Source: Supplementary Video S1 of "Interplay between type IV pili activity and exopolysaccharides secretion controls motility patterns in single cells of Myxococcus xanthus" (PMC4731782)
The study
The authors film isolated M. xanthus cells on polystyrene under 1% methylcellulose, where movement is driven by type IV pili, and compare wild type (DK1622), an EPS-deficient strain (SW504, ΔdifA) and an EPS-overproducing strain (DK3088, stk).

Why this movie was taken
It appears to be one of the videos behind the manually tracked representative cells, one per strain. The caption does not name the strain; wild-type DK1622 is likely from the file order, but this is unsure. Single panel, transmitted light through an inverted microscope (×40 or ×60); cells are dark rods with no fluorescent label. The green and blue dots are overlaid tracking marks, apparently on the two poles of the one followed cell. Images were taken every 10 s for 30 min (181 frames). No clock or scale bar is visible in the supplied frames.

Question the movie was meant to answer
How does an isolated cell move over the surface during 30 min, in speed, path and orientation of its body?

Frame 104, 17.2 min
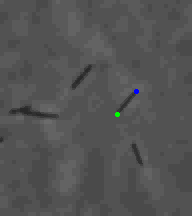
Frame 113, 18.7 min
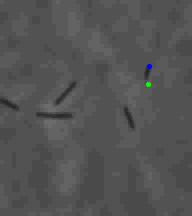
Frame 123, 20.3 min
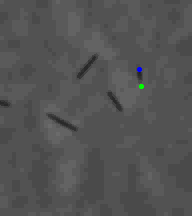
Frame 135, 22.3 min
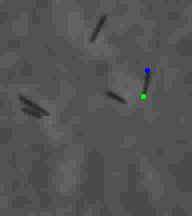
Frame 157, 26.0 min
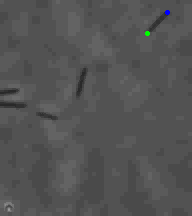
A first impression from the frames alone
Cell may have toppled forward over its attached end, so the two pole labels could be swapped after it stood upright. Seen: at 22.3 min the green-marked rear is about one length behind the blue-marked pole. By 23.0 min it is drawn up to the front while the blue pole shifts only a little, and the marks nearly coincide at 23.2 min. At 24.0 min the whole flat body, including its green-marked rear, lies ahead of where the cell stood. If the raised end had simply dropped back, the body would lie behind or around the attached pole. Inference: the raised end may have gone over the top and landed in front, end over end, or the cell may have walked about half a length or more while upright. When the marks merge, a manual tracker could exchange the poles. The notes' claim that polarity outlasted rearing depends on correct labels, and a topple would be a way to advance or reorient without a normal polarity switch.

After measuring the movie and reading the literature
Standing bacterium probably lowered its tail, not toppled over
A soil bacterium that stood on one end on plastic ended up in front of where it had stood, but the frames in between fit its raised tail coming down behind and a quick forward pull better than an end-over-end tumble, although this one event, filmed every 10 seconds, cannot settle it.

First, what is not settled. The movie has no pole label, no focus series and no frame between 140 and 141. Pole identity across the upright moment is therefore inferred, and my strictest shading test, which ignores which mark is which, supports my reading in only 1 of 3 landing frames.

A single wild-type Myxococcus xanthus cell (strain named) glides with its blue-marked pole in front, rears on that pole, stands nearly vertical at 23.0-23.2 min and later lies flat further on. The first reader suspected a topple over the attached end with labels exchanged. The positions are real in 1 of 1 tracked event: the marks close to 5.4 px against about 30 px when flat, blue hardly moves while green is drawn in, and by frame 145 the whole body is ahead of the standing point.

The landing itself, frames 141-144, was missing from the argument. At 141 the standing point is mid-body; at 142 it is at the rear tip; at 143, after the largest step of the movie, the cell is beyond it. The trailing end is fainter at 141 by all three measures and at 142 by two of three; 143 is within the flat range by two. The halo at 139-140 lies on the trailing side, as earlier in the tether. Exchanging the labels costs more displacement in 5 of 5 steps, least clearly at 140-141. I infer that the tail came down behind and the attached pole led a fast move forward, about 70%.

Against this: frame 142 alone also fits a topple. Shading marks the lower end, not a particular pole: its sign reverses when green leads at 60-65, though clearly in only 2 of 6 frames. A cartwheel with pole exchange would therefore give the same shading. It is disfavoured mainly because the front moved only about 9 px by 141. A pilus pull is untested.

Elsewhere, one EPS-deficient cell lies on opposite sides of a fixed pole at frames 28 and 30, upright between. In its next upright passage (35-37) it turned only about 106 degrees (angles). The stk cell never rears. A second, untracked wild-type cell appears to rear and land further along its path, but its poles cannot be told apart.

The paper plots this tethering (Figure 1) and gives tethering and angle statistics, but not landing direction. Pilus-driven standing, tilting and fast moves are known in other bacteria. One landing is all that is new here; the topple is unsupported, not excluded.

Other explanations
1. Cartwheel with exchange of the attached pole within 10 s, labels swapped, about 12%. For: shading (dark front, faint rear) fits it too; nothing samples 140-141. Against: the front at 141 is about 9 px from the standing point, not near a body length (30 px); the halo leans to the rear 10 s earlier.
2. Topple over a pole that stays attached, labels swapped, about 8%. For: at 142 the rear tip sits on the standing point; the mark-blind contrast at 142 is zero. Against: at 141 the standing point is mid-body; the rear end, which should be the anchor, is the fainter at 141; a fast jump at 142-143 is still needed.
3. Walking while upright, about 6%. For: the untracked cell moves left while short (by eye). Against: in the most upright frames of the tracked cell (139-140) blue moves 1.4 and 1.0 px.
4. Brief release and reattachment, about 4%. Not excluded.
5. File artefact: no exact duplicates. Mark placement may affect measures (a) and (b), and partly (c), whose outline includes the marks.

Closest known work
Nearest: PMC4731782 (source, opened): plots this cell and its tethering. Left as new: only the frame-by-frame account of one landing.
PMC3016331 (opened by keyword): same assay; tethered means one end attached and body lifted; passages read do not discuss landing.
PMC12393216 (opened by keyword): Thermus cells attached by one pole tilt under flow and move led by that pole; same attached-pole lead, but flow-driven.
PMC11125545 (opened by keyword): P. aeruginosa model of walking-crawling transitions; no topple in passages read.
PMC4263163 (opened by keyword): P. aeruginosa slingshot, fast pili-driven jumps tracked by both poles; no rearing in passages read.
PMC6581867 (opened by keyword): Caulobacter Tad pili pull cells upright; more often flat before and during a step, standing after it.
Gibiansky 2010 seen only as a citation. Searches returned no M. xanthus topple report.

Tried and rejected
Darkness asymmetry in SW504: no consistent sign, so the focus test is validated only in the main movie. Mark-blind shading: supports only frame 141 and is weak at 137-138, where a check shows a faded tail. End contrast at 138-140: uninformative. SW504 label swap at frames 2-3: undecided; keep and swap costs computed by hand from a check coordinates are nearly equal (about 37 px). stk as a negative control: it never rears, so it says nothing about landing. Correction to my first version: I had called the second contrast measure label-free, but it uses the marked axis, and some asymmetries I listed as positive are within the flat range.

